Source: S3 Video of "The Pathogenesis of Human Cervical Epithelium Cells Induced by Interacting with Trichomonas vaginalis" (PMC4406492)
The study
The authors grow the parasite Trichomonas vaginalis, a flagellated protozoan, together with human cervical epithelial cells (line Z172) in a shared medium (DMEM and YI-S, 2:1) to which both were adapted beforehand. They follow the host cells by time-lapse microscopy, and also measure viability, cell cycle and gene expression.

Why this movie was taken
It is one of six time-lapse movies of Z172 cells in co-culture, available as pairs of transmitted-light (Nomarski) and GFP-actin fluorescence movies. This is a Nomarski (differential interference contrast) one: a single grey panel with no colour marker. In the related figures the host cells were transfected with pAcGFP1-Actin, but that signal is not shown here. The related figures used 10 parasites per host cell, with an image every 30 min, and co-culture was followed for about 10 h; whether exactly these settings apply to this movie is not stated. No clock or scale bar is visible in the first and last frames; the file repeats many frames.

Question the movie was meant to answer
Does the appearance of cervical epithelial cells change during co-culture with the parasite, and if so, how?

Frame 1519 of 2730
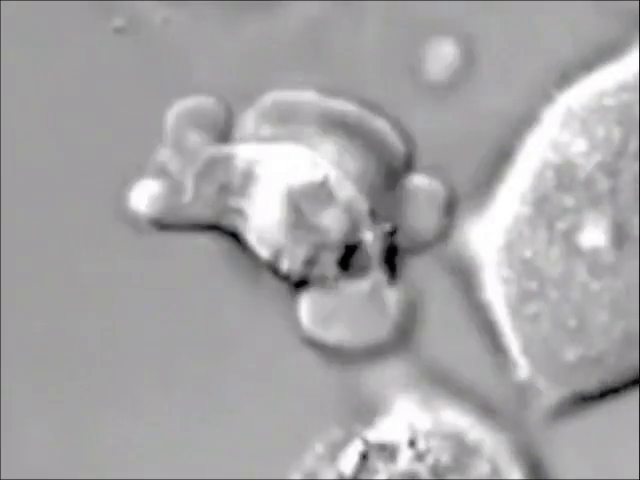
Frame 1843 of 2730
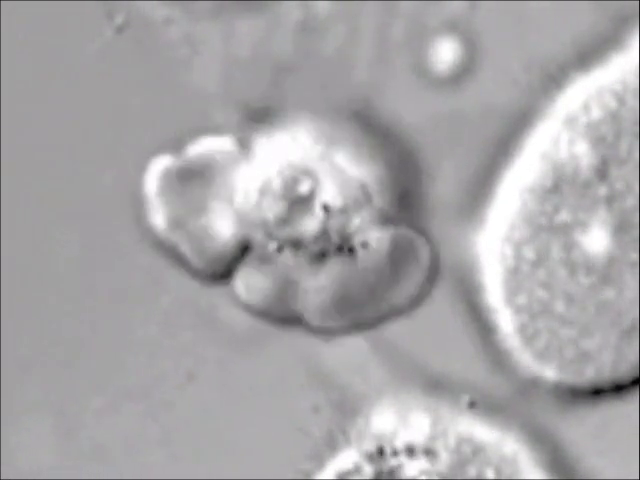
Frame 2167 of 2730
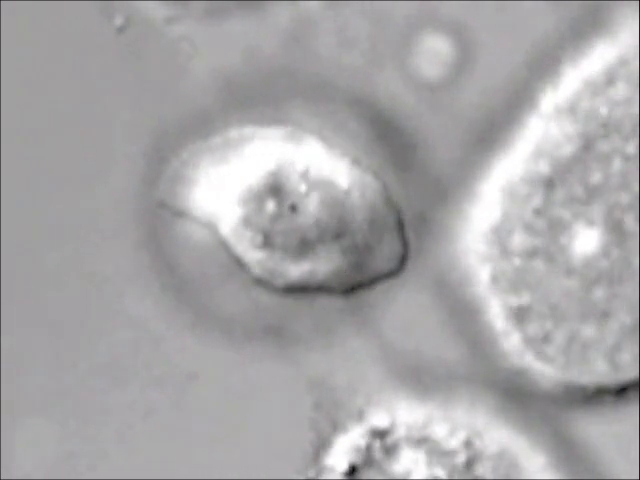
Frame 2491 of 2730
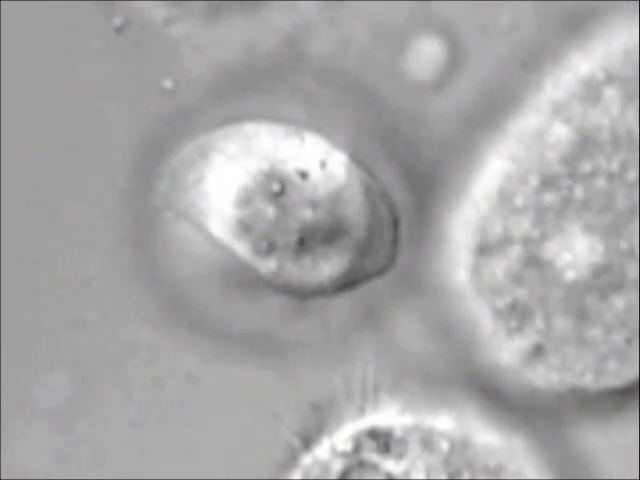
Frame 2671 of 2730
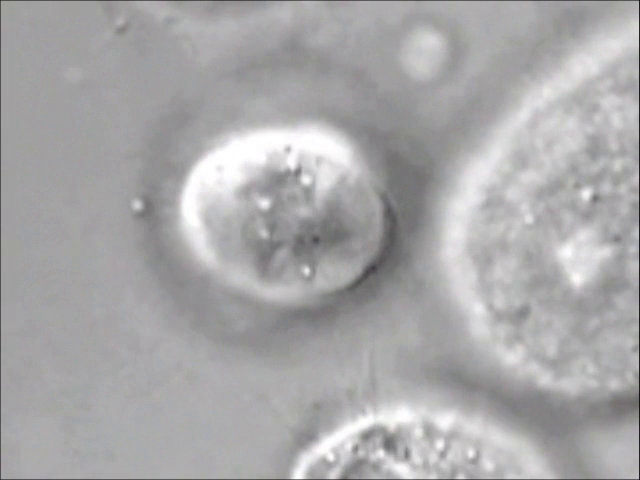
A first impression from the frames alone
A long-blebbing host stops blebbing and ends as a smooth, unlysed oval. Seen: lobes turn over from about 469 to 2078. By 2152 the outline is smooth and tapered, and by 2671 it is a compact oval. No large bleb returns, the core does not fragment, and a probable nucleus with a bright spot is visible around 2004-2152. The paired actin movie, as recorded in my notes, loses its bright arcs at this time. Known: apoptotic blebbing usually ends in fragmentation or secondary lysis. Inference: the cell may have repaired and rebuilt its cortex, run out of ATP, or lost actomyosin to protease or caspase action. The apoptosis label does not predict a smooth end state. A brief parasite visit comes before the stop, but it is one coincidence.

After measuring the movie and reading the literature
A blebbing cell stops and shrinks, unburst
One human cervical cell cultured with a parasite bubbles for most of the movie, then abruptly stops and stays a small smooth oval that keeps its fluorescent protein; this fits a dying cell whose bubbling machinery has failed before its membrane bursts, but death and its cause were not tested.

One cervical epithelial cell (1 of 1 sustained blebbing cell in the movies) co-cultured with Trichomonas vaginalis retracts, blebs for most of the movie and then goes still. What could not be tested comes first: there is no caspase, ATP or dye readout, no wash-out, and no second blebbing cell. Death and the cause of the stop are therefore inferred.

The stop itself is seen. Full-size lobes turn over to frame 2106, the last remnant is at 2111, and by 2121-2126 the outline is smooth. Frame-to-frame change falls from a median of 14.8 to 2.3 and does not return to the bleb range. The paired actin movie drops at about the same frame numbers. The neighbour keeps its usual motion and sharpness, so focus or frozen frames do not explain it.

Protein has not leaked out: cell/neighbour fluorescence is 0.98 at 2150 and 1.01 at 2600, while the lysing cell in S6 falls about threefold as the cell above it halves. Small-molecule leakage is untested. Recovery looks unlikely: bright actin arcs weaken from about 1950-2000, the signal ends nearly uniform, and the cell rounds without respreading to about 2660. The GFP-dark core, probably the nucleus, went from about 80-110 px to 56-72 px before the stop, compatible with condensation or with rounding.

Several results cut against a neat story. Lobes stay large to the end, so there is no gradual run-down. Some arcs persist at 2036-2066. The neighbour's arcs weaken at a similar time and all six measured regions dim, so a field-wide decline may contribute. The core could not be measured from 2116 to 2501. Part of the area loss may be dimming.

The simplest account, about 70%, is the quiet phase of apoptosis-like death: blebbing needs actomyosin and ATP, and ends when either fails, before rupture. In apoptotic human cells ATP falls after caspase-3 activation and forced ATP depletion reduces blebbing (PMC7556867). A still, intact stage before secondary lysis is expected (established knowledge). Neuronal cells can recover from blebbing, but regain normal form (PMC10329692). The late parasite contact is one event and lobes continue after it.

The paper labels this cell 'apoptosis' in Fig 4B/D at 10 h, still lobed, resembling frame 1951 by eye. I found no description of what follows in the text read. Fig 4 indicates that the movies are crops of one field. S2 Fig, the no-parasite control, was not viewed.

Verdict: a real stop in one cell, undescribed in the text read, and most likely an ordinary end to apoptotic blebbing.

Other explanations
(1) Repair/cortex rebuilding (recovery), about 10%. For: smooth outline, GFP kept; recovery from blebbing is known after stressor removal (PMC10329692). Against: actin becomes uniform rather than cortical, cell shrinks, no respreading. Wash-out test cannot be run.
(2) Field-wide decline (spent medium, pH, light dose) as main cause, about 12%. For: fluorescence falls in 6 of 6 measured regions after about 1510; neighbour p99/median 1.62 (1800) to 1.30 (2050). Against: neighbour rebounds to 1.43 at 2300, S2 upper cell stays near 1.45, neighbour motion unchanged.
(3) Lysis at the stop, under 3%: GFP kept, unlike the S6 lysing cell. Small-molecule leak is untested.
(4) A parasite visit triggers the stop, under 5%: a parasite touches the upper lobe at 2056-2061 and a bright blurred body is beside the cell at 2066, but lobes continue about 45 frames; long contact at about 1189-1369 did not stop blebbing (stage-1 sheets). n = 1 event; my automatic visit detector failed.
(5) Focus, splice or frozen frames, under 2%.

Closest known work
Nearest opened: PMC7556867 (passages): ATP falls after caspase-3 activation in apoptotic human cells; PANX1-knockout cells bleb more; forced ATP depletion reduces blebbing. Same: blebbing that fades in dying cells. Differs: defined stimulus with reporters, no parasite. Left as new: one parasite-exposed cell in which the stop is timed with GFP-actin and GFP is retained; no new mechanism.
PMC10329692 (passages): neuronal cells recover from blebbing and nuclear condensation after stressor removal. Differs: this cell does not regain its form.
PMC8087448 (abstract only): ROCK1 cleavage needed for forceful contraction and blebbing.
PMC12401683 (abstract only): apoptotic cells disassemble or otherwise go to secondary necrosis.
PMC5748870, PMC8665556 (abstract openings only): T. vaginalis induces apoptosis in SiHa cells; no single-cell bleb dynamics in what was shown.
PMC4406492 (source): labels the cell apoptosis, end not described in the text read.

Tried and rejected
Texture segmentation of the Nomarski cell failed (whole frame selected). First core finder latched onto the mask edge in many frames; the second failed in about half the late frames. The parasite-visit detector fired on ordinary motion, so contact lag is by eye. No real clock: no time stamp, and the 10 h = about frame 1951 match is visual. GFP is display-processed and saturated before about 1900, so only late within-movie ratios are used. First reader's 'arcs lost at this time' is refined: they weaken before the stop, with remnants until about 2066. 'Apoptosis does not predict a smooth end' is rejected as too strong.

